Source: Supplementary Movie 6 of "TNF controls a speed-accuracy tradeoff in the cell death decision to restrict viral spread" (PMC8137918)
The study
The authors ask how the cytokine TNF affects the death of infected and uninfected cells and the course of herpes simplex virus-1 (HSV-1) infection, using cultured mouse cells, a mathematical model and whole mouse corneas kept alive in culture.

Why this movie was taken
It is the TNF-treated cornea; a companion movie shows an infected cornea without added TNF. A small patch of epithelium on an eye from an R26-H2B-mCherry mouse (labelled nuclei) was disrupted with a burr, and the eye was incubated overnight with fluorescent HSV-1 and washed. The cornea was dissected, embedded in agarose with 50 ng/ml TNF and imaged by light-sheet microscopy. Purple is HSV-1 (fluorescent capsid protein VP26); orange is dead cells (Sytox Green stain); grey is presumably the nuclear label. Single panel, 3D rendering on a white background; the viewing angle differs between the first frame (side view) and last (face-on). Printed clock 00:00 to 48:00 h; frame interval not stated. Scale bar 100 µm.

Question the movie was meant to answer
Where and when do virus signal and dead-cell signal appear in a TNF-treated cornea, and how do they change over time?

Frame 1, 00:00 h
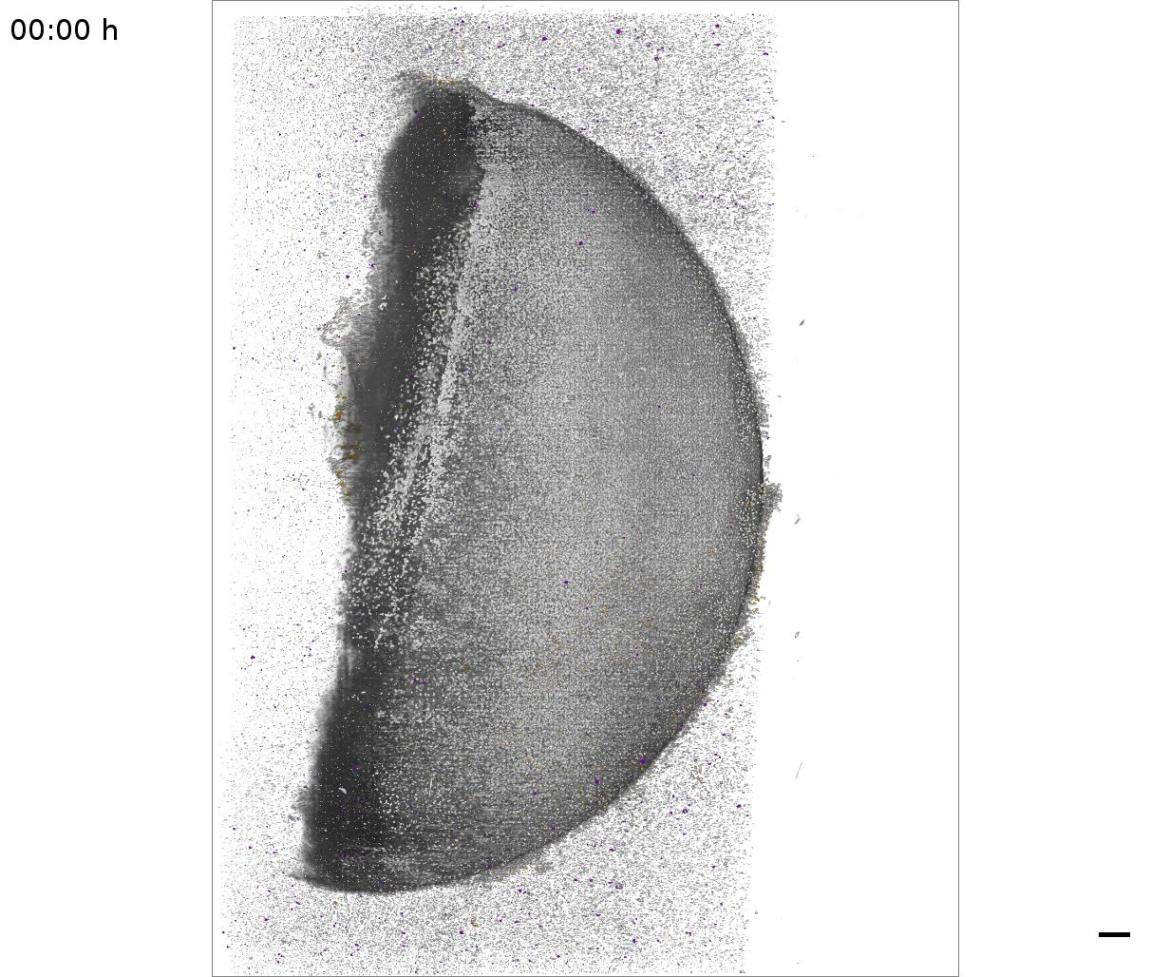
The cornea is a transparent dome whose outer surface is a stratified epithelium, renewed by dividing basal cells and sealed by tight junctions between its surface cells. That seal normally keeps HSV-1 out, so the burr wound gives the virus access to susceptible cells, from which it can spread to neighbours. Infected cells make the capsid protein VP26 late in replication, so strong VP26 signal should mark cells assembling new particles, while Sytox enters only cells whose membranes have failed. TNF can switch on NF-κB survival and inflammatory genes or, through caspase-8 or RIPK kinases, drive death. The experiment asks whether TNF-exposed cells die, whether they are the infected ones, and whether death limits viral spread.

At the start, after overnight exposure to virus, the dome is largely intact, with a dense, presumably nuclear, signal throughout. Near its apex the surface is frayed, with a small tuft of cells lifting off and scattered Sytox-positive cells there and along one flank; this is probably the burr wound, though handling could contribute. Other dead cells lie at the cut rim, likely dissection damage. VP26 appears only as isolated specks, similar in the surrounding agarose, so they may be background or free particles. No established infection focus is visible yet.

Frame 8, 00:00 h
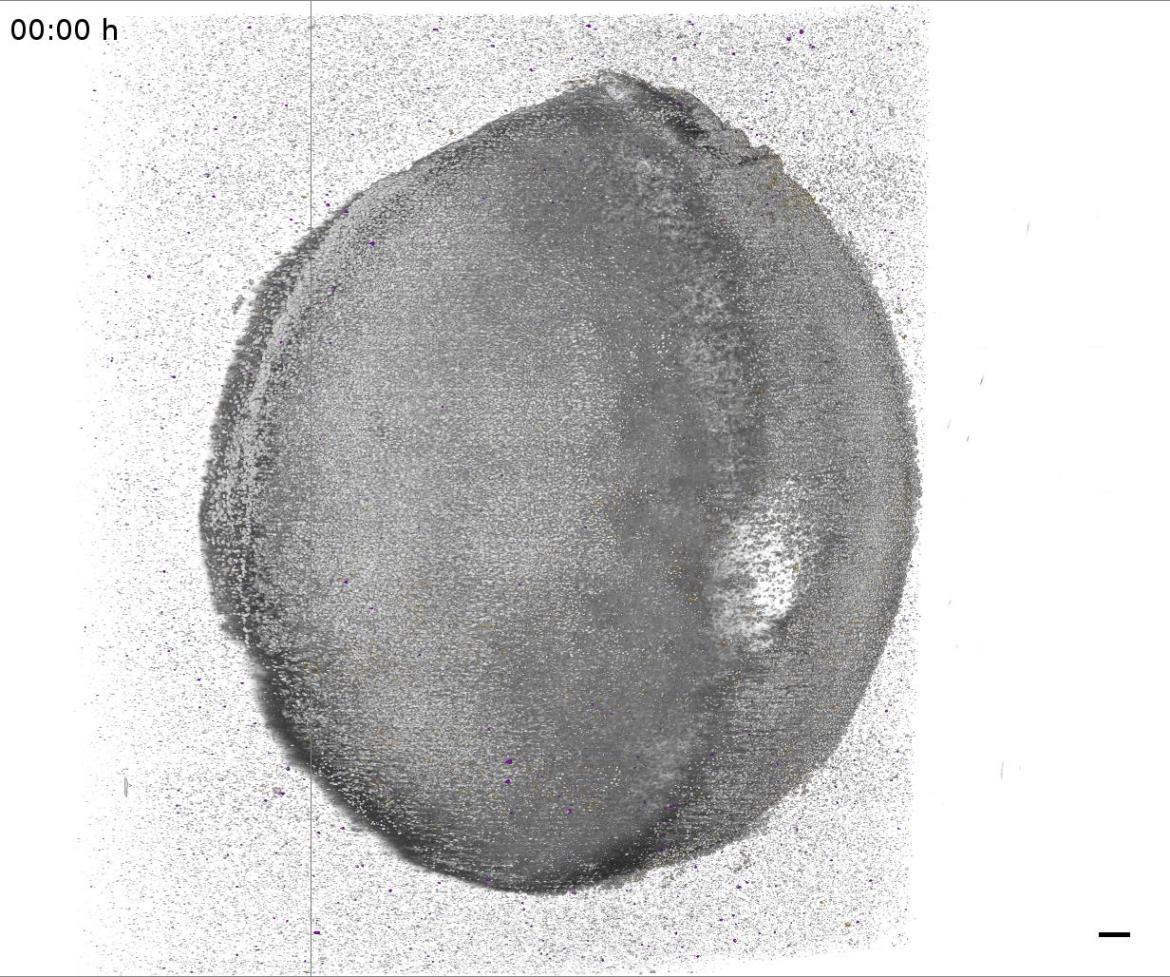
No biological time has passed: the clock still reads 00:00, and the same cornea is being turned so that its outer, convex surface comes toward us. Changes in outline and signal density therefore say nothing about cell movement, death or viral spread.

The turn does expose more of the starting epithelium. A patch near the apex has sparse presumed nuclear signal, roughly level with the frayed tuft seen in profile. This could be where the burr removed epithelial cells, though light-sheet signal loss could also produce such a gap, so the wound's identity remains tentative.

Sytox-positive cells are still sparse across the exposed surface, with a small group by the creased upper rim, where cutting may have killed them. VP26 is still limited to isolated specks, including a pair on or near the lower dome, with none of the clustered signal expected of neighbouring cells producing capsids. The newly exposed area thus supports a baseline of little death and no evident infection focus.

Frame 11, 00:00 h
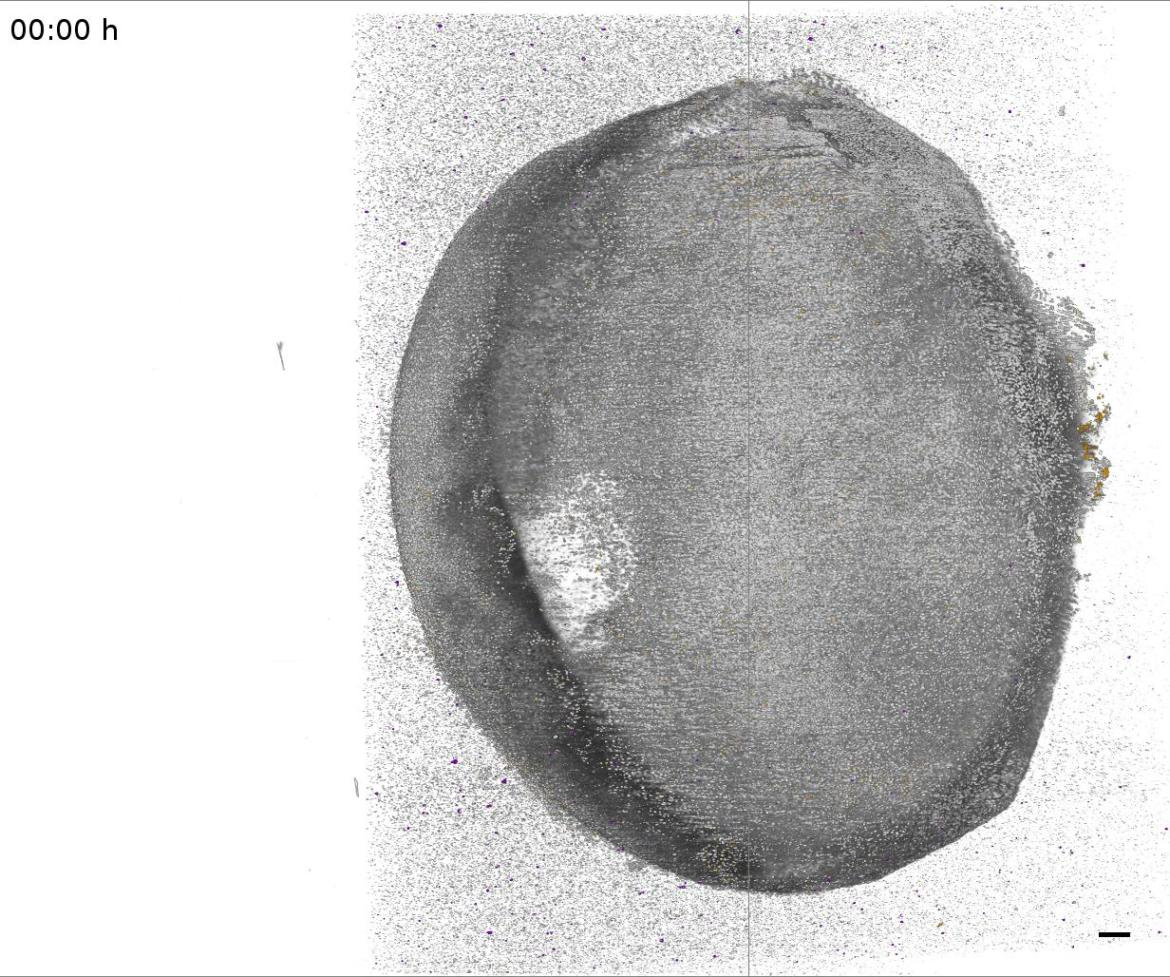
The cornea is still at time zero and only being turned, so no death, viral spread or repair has occurred. A compact cluster of Sytox-positive cells comes into profile on a ragged fringe at the cut rim, well away from the frayed tuft near the apex. It matches the dead rim cells seen at the start, cells whose membranes had probably already failed when the eye was cut. Dying there cannot be credited to TNF without change over time.

The nuclear-poor patch swings across the face of the dome and stays sharp from several angles, with separate, spaced nuclei inside it rather than bare ground. That fits a place where the densely nucleated epithelium is missing and sparser cells show through, so it remains a good candidate for the burr wound, though incomplete signal at depth could contribute.

Elsewhere Sytox-positive cells are few and scattered. VP26 remains in isolated specks, with none accumulating around the dead cluster, so there is no sign yet that those cells were making capsids.

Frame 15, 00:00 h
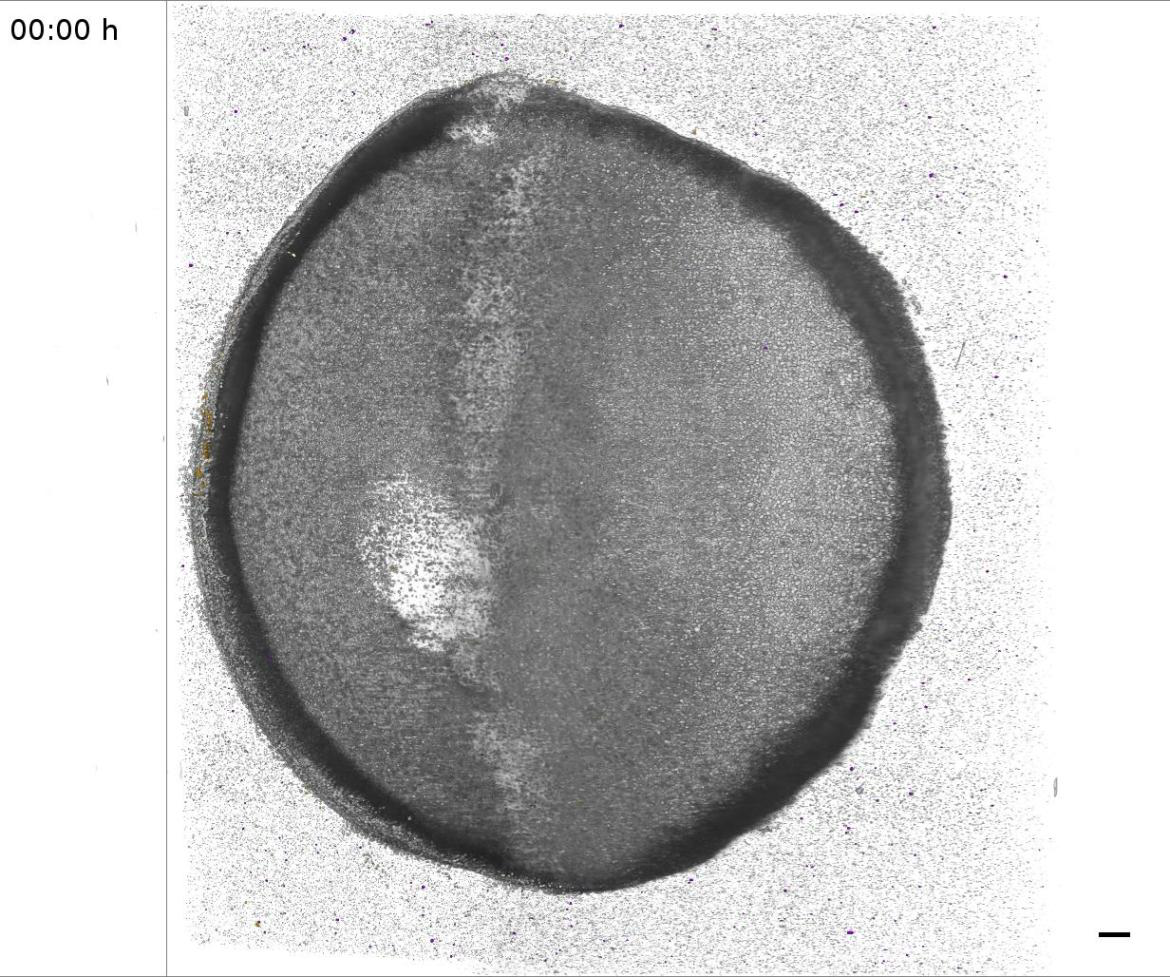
The cornea is still at time zero, so cells have not died, moved or passed on virus; the turn has brought its hollow inner face into view. In life, a single-layered endothelium here pumps fluid out of the stroma to keep the cornea clear. The evenly spaced nuclei across part of this face may belong to it, although deeper stromal or epithelial nuclei could show through.

Almost no inner-face cells take up Sytox, so this side probably came through dissection with intact membranes. The compact dead cluster sits along the cut rim as the hollow opens, which fits dissection injury.

The nuclear-poor patch shows from this side too, so the whole wall is thinned there. A straight sparse band runs nearly rim to rim, but the patch lies beside it and is far more nuclei-poor. The band is probably signal loss; the patch looks like a real gap in the epithelium, as a burr would leave. VP26 still forms only isolated specks, with no infection focus.

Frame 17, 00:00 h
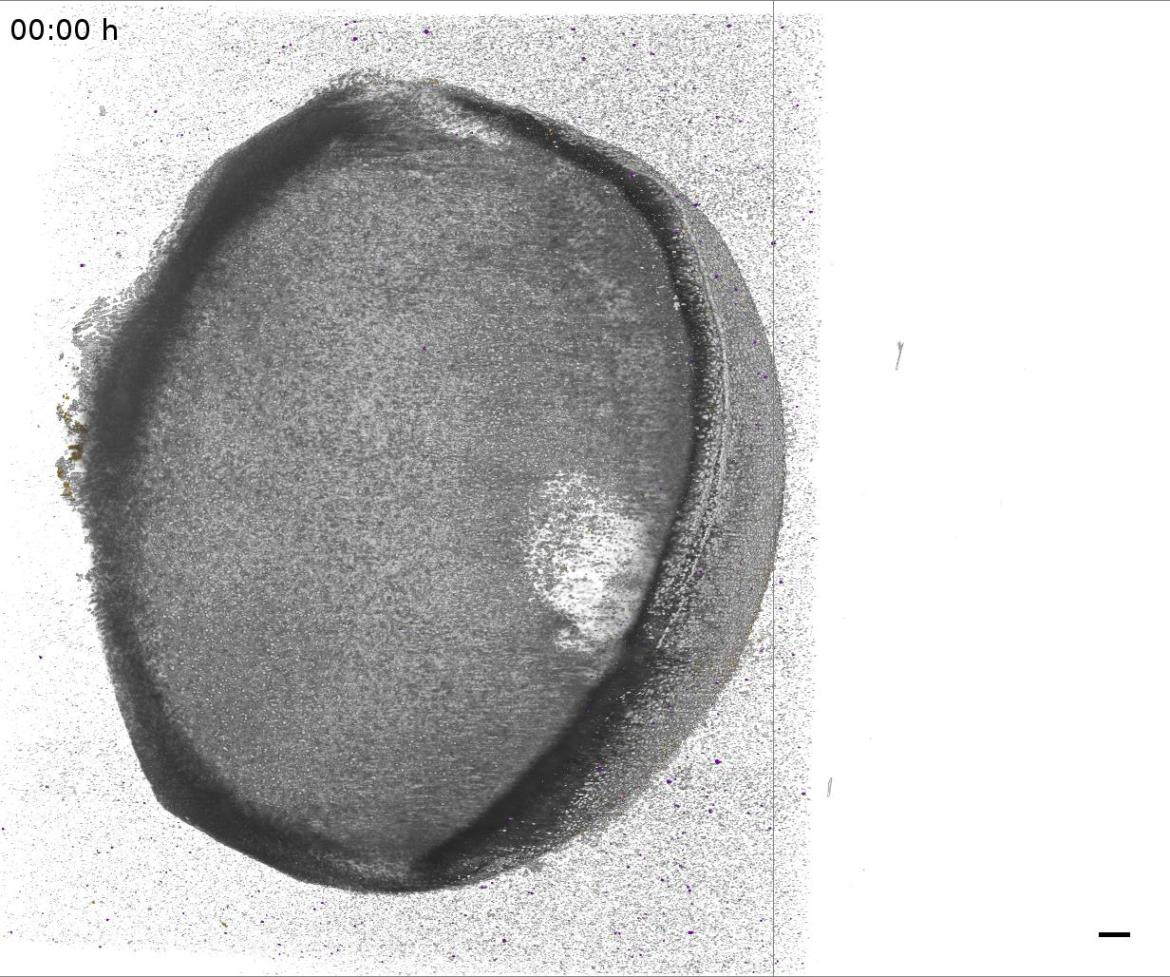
The cornea is still at time zero and only being turned, so nothing here is death, spread or repair. The dead cluster now stands clear of the cut edge on a ragged fringe of tissue, on the side opposite the outer dome coming into view. Apical cells would have swung with the dome, so this supports rim cells killed by dissection rather than by virus or TNF.

The straight sparse band fades with viewing angle, while the nuclear-poor patch stays sharp, with a few spaced nuclei inside. The band therefore looks like an imaging effect and the patch like real local thinning. It lies deep in the dome wall, away from the rim, where a burr wound is plausible though unproven.

Only a faint scatter of Sytox-positive cells dots the emerging outer flank. VP26 specks there resemble those in the agarose, so the epithelium still shows no infection focus.

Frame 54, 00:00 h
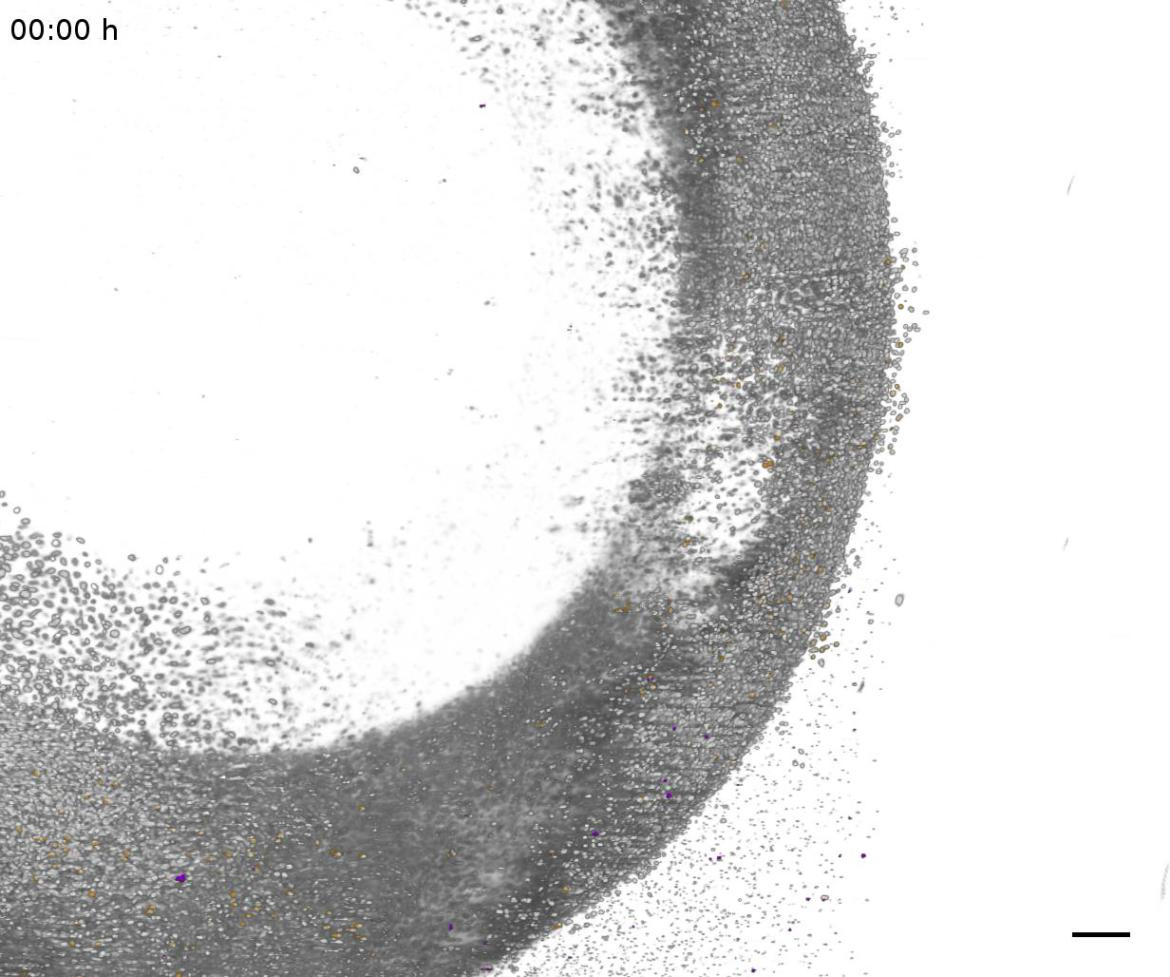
Biologically the cornea is still at time zero. As the turn continues before the cut, dark tufts of loosened tissue seen in profile swing onto the margin of the nuclear-poor patch. Torn cells at its edge are what a burr would leave, so the patch is now the likeliest wound.

The large central opening is a digital cut through the image, with magnification raised, and not a hole left by dying cells. It separates a densely nucleated wall from more widely spaced nuclei lining it, which would fit packed epithelium over sparse stromal keratocytes. Where those nuclei fade, signal loss at depth is likely.

Close up, individual Sytox-positive cells dot the wall, its outer edge and the margins of the patch, a low-level baseline death that may reflect shedding, burr damage or handling. The opaque display could hide more beneath the surface.

One VP26 spot in the lower wall is roughly cell-sized and could be an early infected cell or a particle clump. With no VP26-positive neighbours or matching Sytox, it is not yet a spreading focus.

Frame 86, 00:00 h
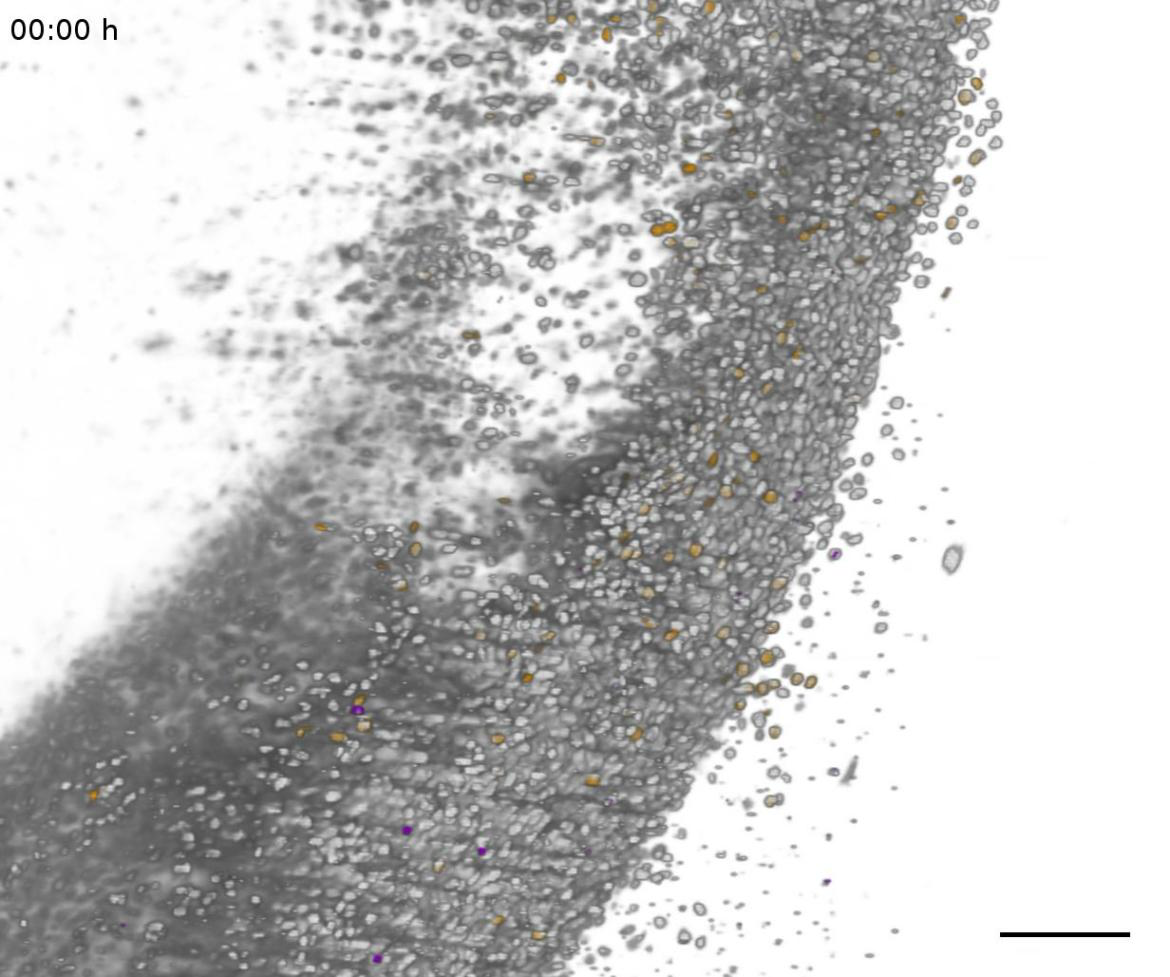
The cornea is still at time zero. Magnification alone has increased, so the greater number of visible Sytox-positive cells is not a wave of death. Sytox now resolves into compact bodies the size of neighbouring nuclei, as expected when membranes fail and the dye reaches DNA. These dead cells are mostly single among many unstained neighbours. Others lie in small groups among loosened cells at the outer margin, where normal shedding or abrasion could explain them.

Several VP26 spots within the wall also approach nuclear size. HSV-1 capsids assemble in the nucleus, so these could be early infected cells, and I may have leaned too far toward background or free particles. Specks still occur outside the tissue, however. One VP26 spot below the nuclear-poor patch touches a Sytox-positive body, but contact in a 3D rendering does not show that it is the same cell. Most dead cells lack VP26, so the baseline deaths need no infection to explain them.

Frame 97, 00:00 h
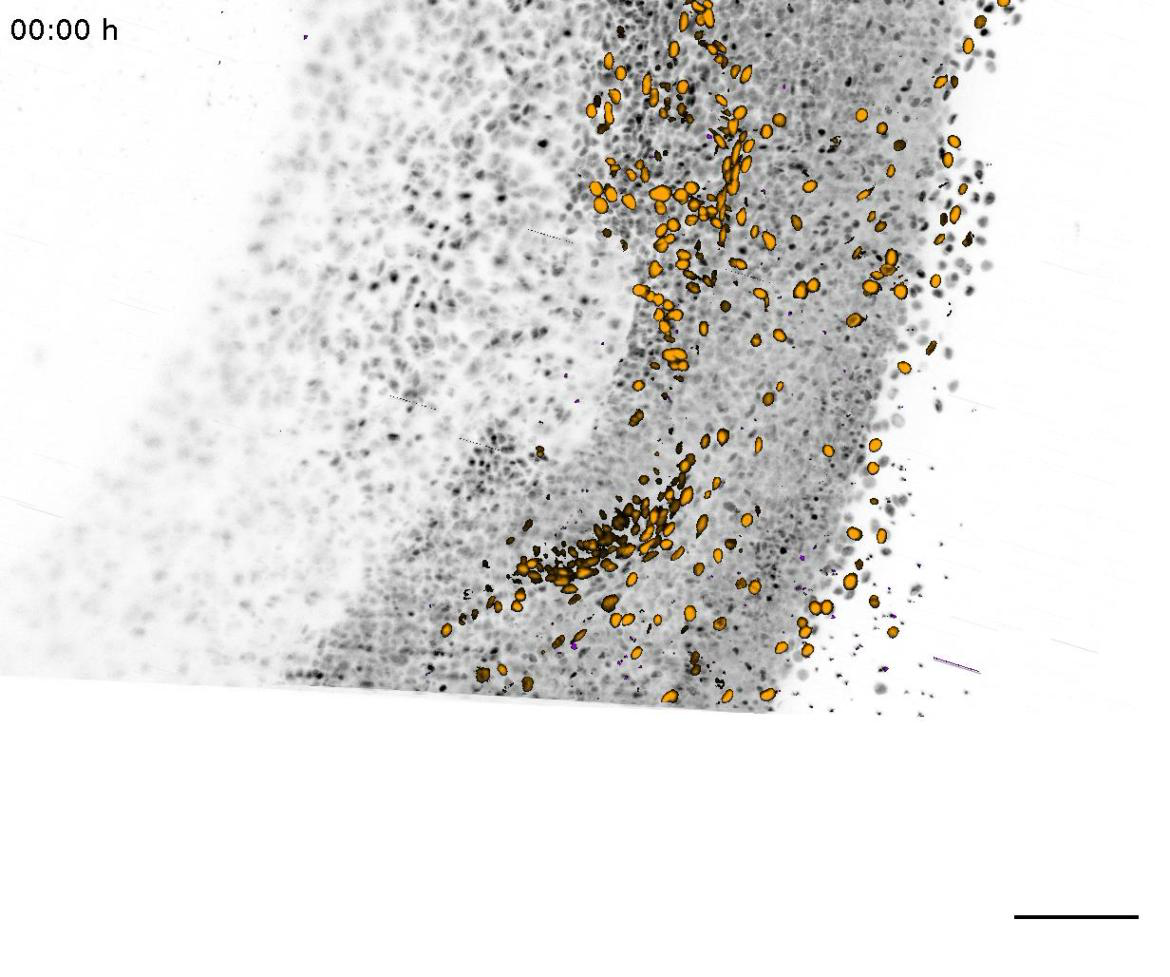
The cornea is still at time zero, but a more transparent rendering of the nuclei now reveals a concentrated zone of death that the tissue had hidden. No new deaths are shown. Sytox-positive cells crowd along the border between the densely nucleated sheet, probably epithelium, and the nuclear-poor area, then continue below it as a tight crescent. Dead cells lining part of the patch's margin strengthen the case for a burr wound there.

Many bodies in the crescent are smaller than neighbouring nuclei, which would fit condensed or fragmented nuclei from damaged cells. Overnight infection or early TNF exposure could also have contributed.

VP26 remains in tiny specks, with none concentrated among the dead cells, so capsid production does not visibly explain this zone. The earlier nucleus-sized VP26 spots cannot be followed, as most would lie beyond the displayed volume's straight lower edge. This is the baseline against which later death should be judged.

